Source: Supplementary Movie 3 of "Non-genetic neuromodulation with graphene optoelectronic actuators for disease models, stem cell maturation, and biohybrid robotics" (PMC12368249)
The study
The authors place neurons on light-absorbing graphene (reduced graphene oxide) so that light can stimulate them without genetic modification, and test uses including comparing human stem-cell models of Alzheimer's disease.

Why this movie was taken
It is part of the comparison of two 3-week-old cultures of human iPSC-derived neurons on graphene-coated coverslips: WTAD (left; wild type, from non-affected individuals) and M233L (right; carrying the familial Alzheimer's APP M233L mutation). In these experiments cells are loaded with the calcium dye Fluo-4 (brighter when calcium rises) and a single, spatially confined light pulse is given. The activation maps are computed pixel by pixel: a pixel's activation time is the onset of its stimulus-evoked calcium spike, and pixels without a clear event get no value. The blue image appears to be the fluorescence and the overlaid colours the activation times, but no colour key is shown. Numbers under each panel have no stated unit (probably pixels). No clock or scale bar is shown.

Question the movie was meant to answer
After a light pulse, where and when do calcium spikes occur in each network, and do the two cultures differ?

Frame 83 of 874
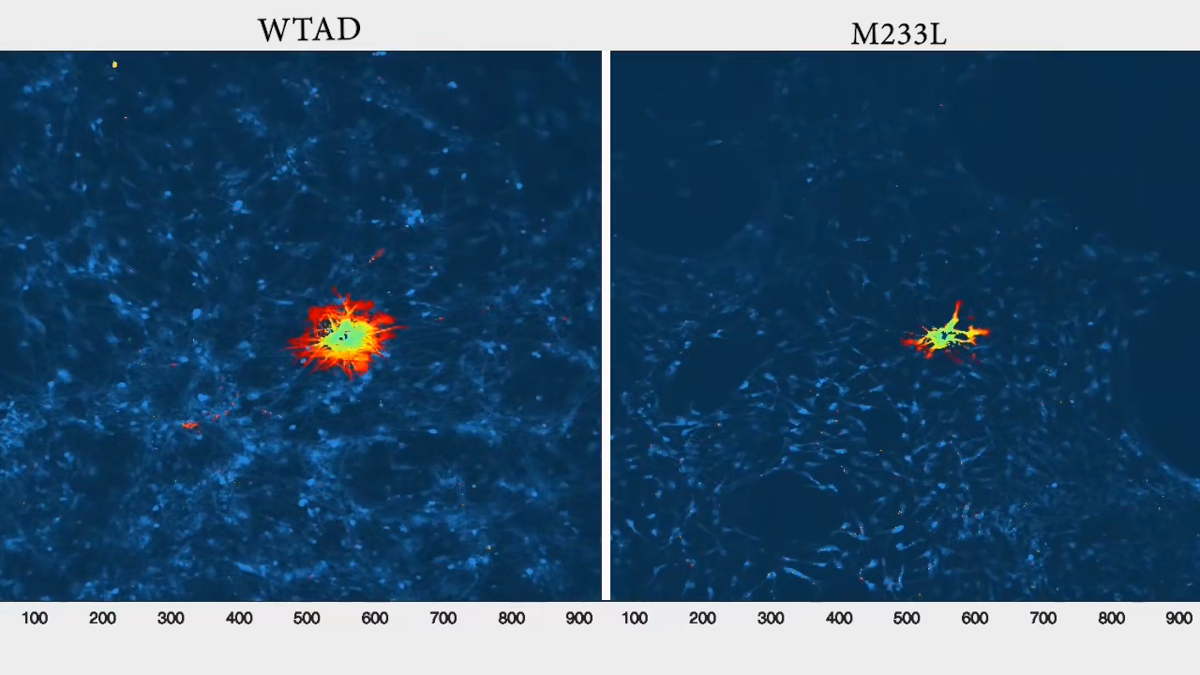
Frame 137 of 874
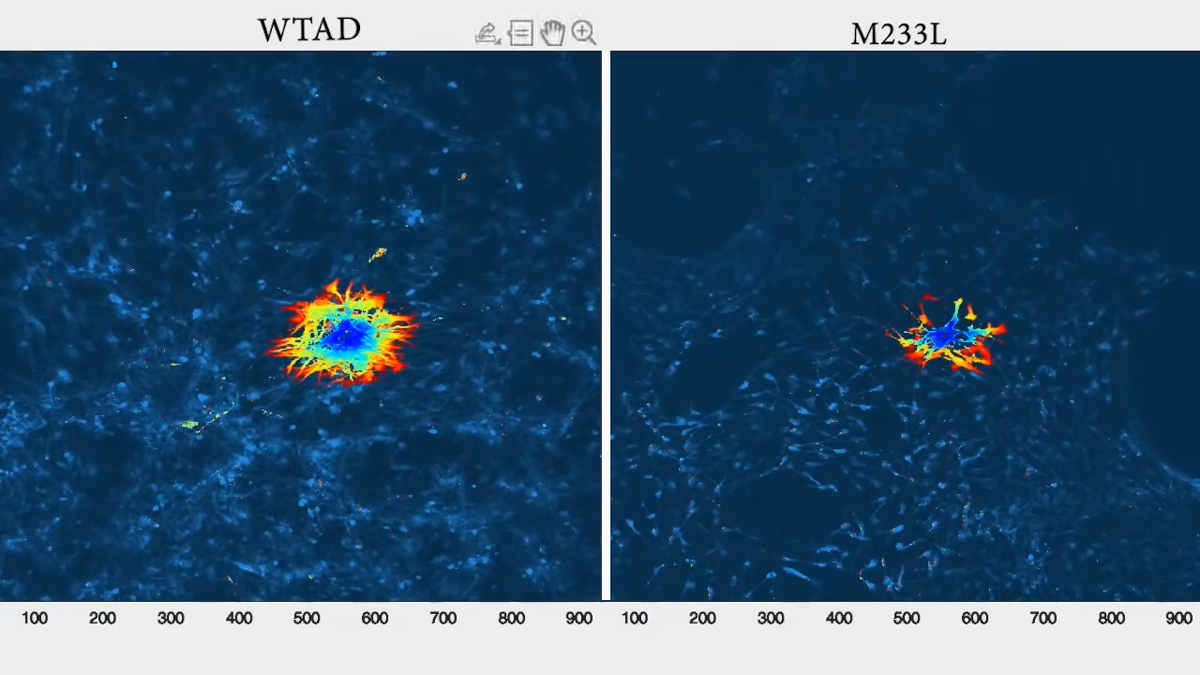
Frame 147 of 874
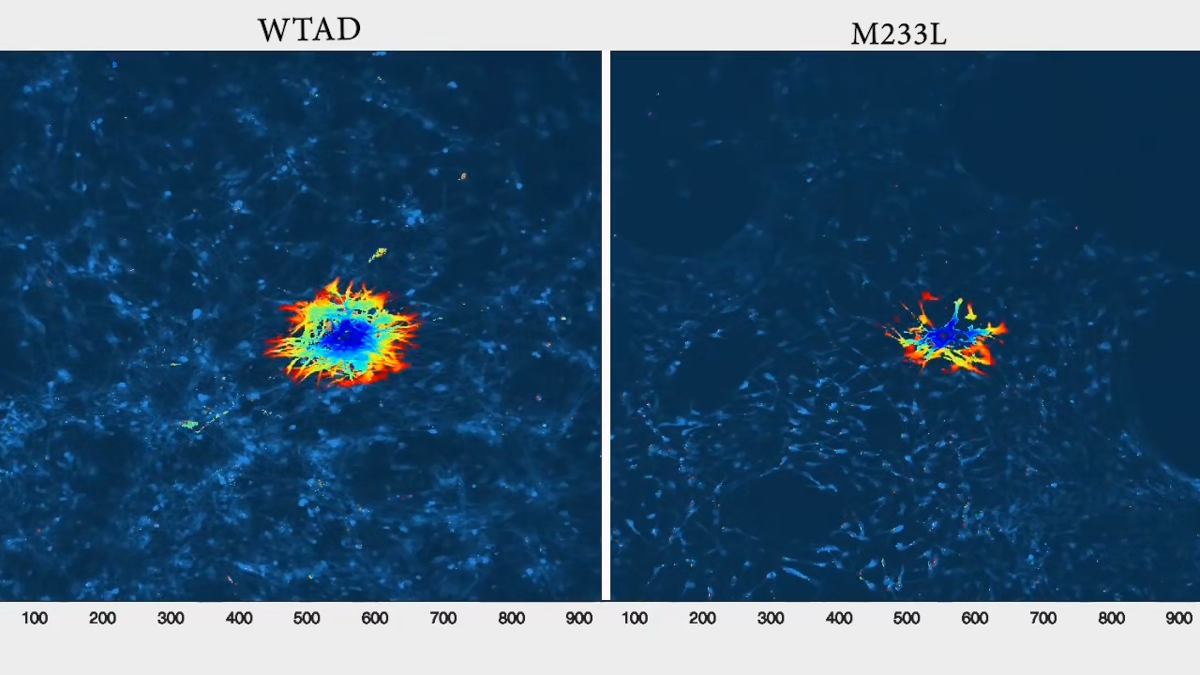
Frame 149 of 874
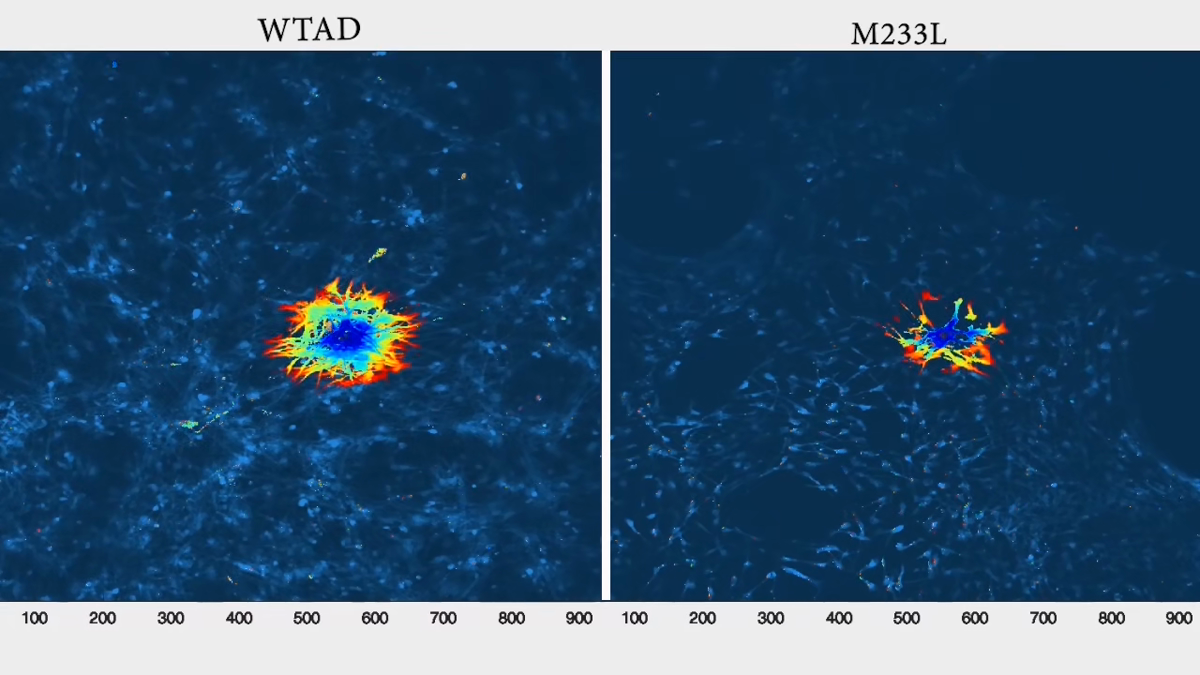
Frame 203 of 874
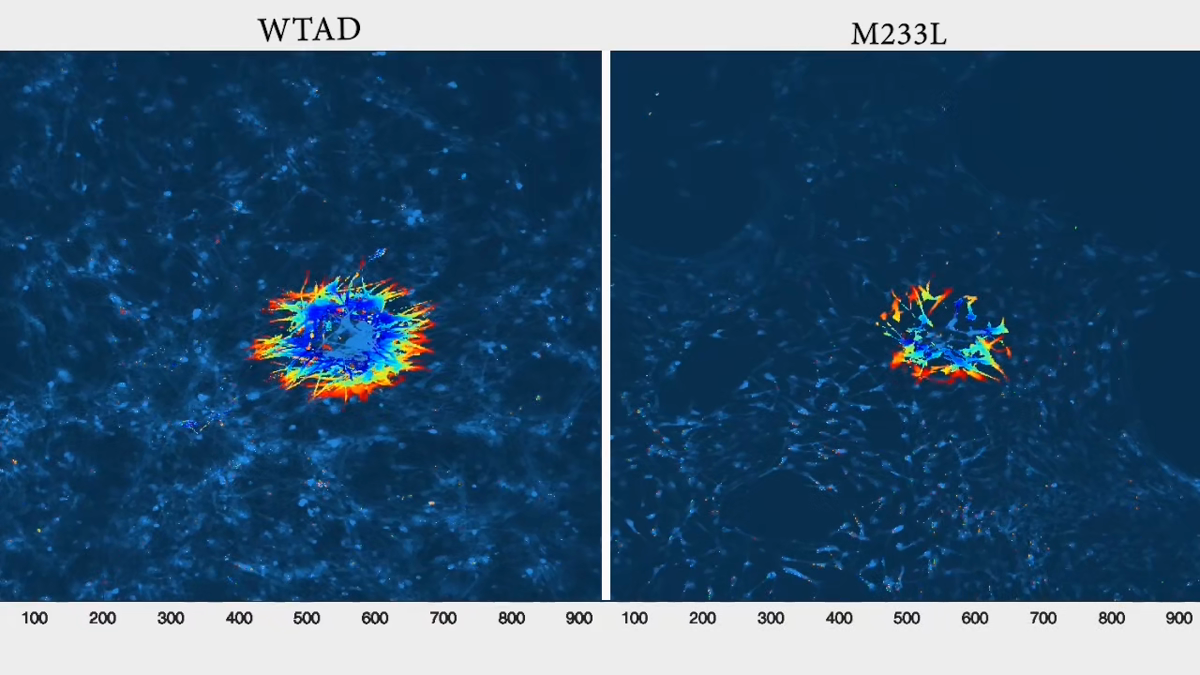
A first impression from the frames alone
WTAD front seems to shift from near-constant speed to diffusion-like spread, with radius growing as the square root of time. Seen, measured roughly by eye on the contact sheets: WTAD half-width grows almost in proportion to frame number until about frame 149. From then to about frame 745, squared half-width divided by frame number stays nearly constant, and it falls somewhat by frame 871. M233L is more irregular but from about frame 299 to 541 it also looks roughly square-root-like, with a lower coefficient. The notes reported slowing but not this form. Established: a relay that regenerates fully at each cell tends to hold its speed, whereas diffusion-limited spread slows this way. A threshold contour from one brief release should eventually stop and retreat. Inference: an early regenerative or directly driven phase may give way to spread set by a diffusing messenger fed by prolonged or secondary release. The lower M233L coefficient could reflect weaker release, higher threshold or faster clearance.

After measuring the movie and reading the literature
Light-triggered calcium ring slows as it spreads
After a pinpoint light pulse, calcium rises spread outward through three neuron fields and slow down roughly as a diffusing chemical might, but no constant-speed first phase was found and the cause was not tested.

What cannot be tested here comes first: there is no blocker, energy series or bare-glass spot control, so the cause of this spread is inference. What is seen is its shape and timing, in three fields.

A light pulse on one spot of a three-week-old human neuron culture starts a ring of calcium rises. The first reader proposed constant speed followed by diffusion-like slowing. Because the movie appears to be a screen capture, I checked its clock with the overlay's own fade, which is even to about 11%, and corrected the sideways stretch.

All three fronts slow. In WTAD, radius squared divided by frame stays at 101-130 square micrometres from frame 152 to 752, as the first reader estimated. The early constant speed is not there: radius per frame falls from 1.34 to 0.82 between frames 32 and 152, and the exponent is 0.59 before frame 149 and 0.58 just after. A synthetic switch placed on the same pixels was recovered clearly, while the real data gained nothing from it. After frame 450 the exponent is 0.29, and a saturating curve fits the whole WTAD record best. A response delay could explain the slow start; the unmarked pulse time limits the first frames.

M233L does not follow neatly. A power law of 0.65 fits best, late slowing is not shown, and before frame 450 a straight line beats the square root. Raw Supplementary Movie 2 slows strongly, exponents 0.64 to 0.29, and there a finite release crossing a threshold fits best. That law is best in one of three fronts.

Distance alone explains 79-87% of onset variance in all three. The front is round in WTAD and early in Movie 2, but irregular in M233L and late in Movie 2. By eye, neurites are lit inside the disc and unlit beyond, yet tangential neurites lag radial ones. A mainly diffusing messenger is my preferred account (about 60%); a fading relay is the main rival (about 30%). Synaptic action potentials are unlikely for the main ring.

The paper plots these times in Fig. 4h and reads them as connectivity; a reviewer noticed the slowness. I found no distance-time law in passages read. Slowing laser calcium waves and square-root fronts are known elsewhere, so this is a new case of a known kind. The genotype contrast, one field each, cannot be interpreted from this. Purinergic and glutamate blockers, tetrodotoxin and bare-glass pulses would decide.

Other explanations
1. Relay that fades with distance, or calcium travelling along neurites: about 30%. For: saturating fit in WTAD; exponents above 0.5 overall in both Movie 3 fields; tangential neurites later than radial at the same radius (residual gap about 9 frames at 50-80 px; gaps of 0.6 to 15 across four radius bands), though sampling bias could do this; one Movie 2 neurite runs ahead in a near-straight line. Against: roundness in WTAD and early Movie 2, partly lit neurites.
2. Regenerative early phase then diffusion (the first reader's form): about 10%, partly overlapping rival 1. For: radius squared/frame rises at first. Against: no switch in 0.01 (-0.06 to 0.12) exponent difference, and a clean switch would have been seen. A delay plus sqrt gives a similar rise. A weak or very short phase is not excluded.
3. Synaptic spread of action potentials (authors' reading): under 10% for the main ring. Against: speed and shape. A few far WTAD spots ahead of it (220 of 32,776 pixels dropped; 0 of 12,830 in M233L) may be such events or noise.
4. Playback or display artefact: under 5%, given the fade clock, Fig. 4h and raw Movie 2.
5. Lower M233L coefficient as genotype effect: cannot tell; one field each, sparser cells around the M233L spot.

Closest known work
Nearest opened: PMC13738708 (abstract-length text only): single-cell laser injury in endothelium, front slows and stops near 197 um, needs extracellular ATP beyond the first ring, kinematics consistent with ATP diffusion. Same: point laser, slowing. Differs: cell type, intended injury, blockers used. What is left as new: a measured slowing front in human iPSC neurons on graphene, without mechanism.
PMC5640625 (opened passages): astrocytes, fast gap-junction zone near the source and slow diffusing-ATP zone beyond; the two-zone idea of the first reader. Mechanical stimulus.
PMC9586480 (opened passages): plant wound glutamate front, exponent 0.494, read as diffusion; same analysis, different organism.
PMC4701926 (opened passages): laser-evoked Fluo-4 waves in embryonic mouse cortex, reduced or abolished by suramin; faster; no radius-time law in passages read.
PMC11469046 (not opened, search text only): photothermal point stimulation for intercellular calcium waves.

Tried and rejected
Cumulative sector maximum as front plateaus artificially in M233L; replaced by newly active pixels per sector. First finite-release fits diverged and were refitted. Uneven timing rejected by the fade clock. Clean linear-to-sqrt switch not supported. A square-root law for M233L frames 299-541 was not separately fitted; radius squared/frame there drifts between about 55 and 97 um2. Partly lit neurites were judged by eye, not counted. Movie 2 pixel size and frame rate are unknown, so its coefficient was not compared.

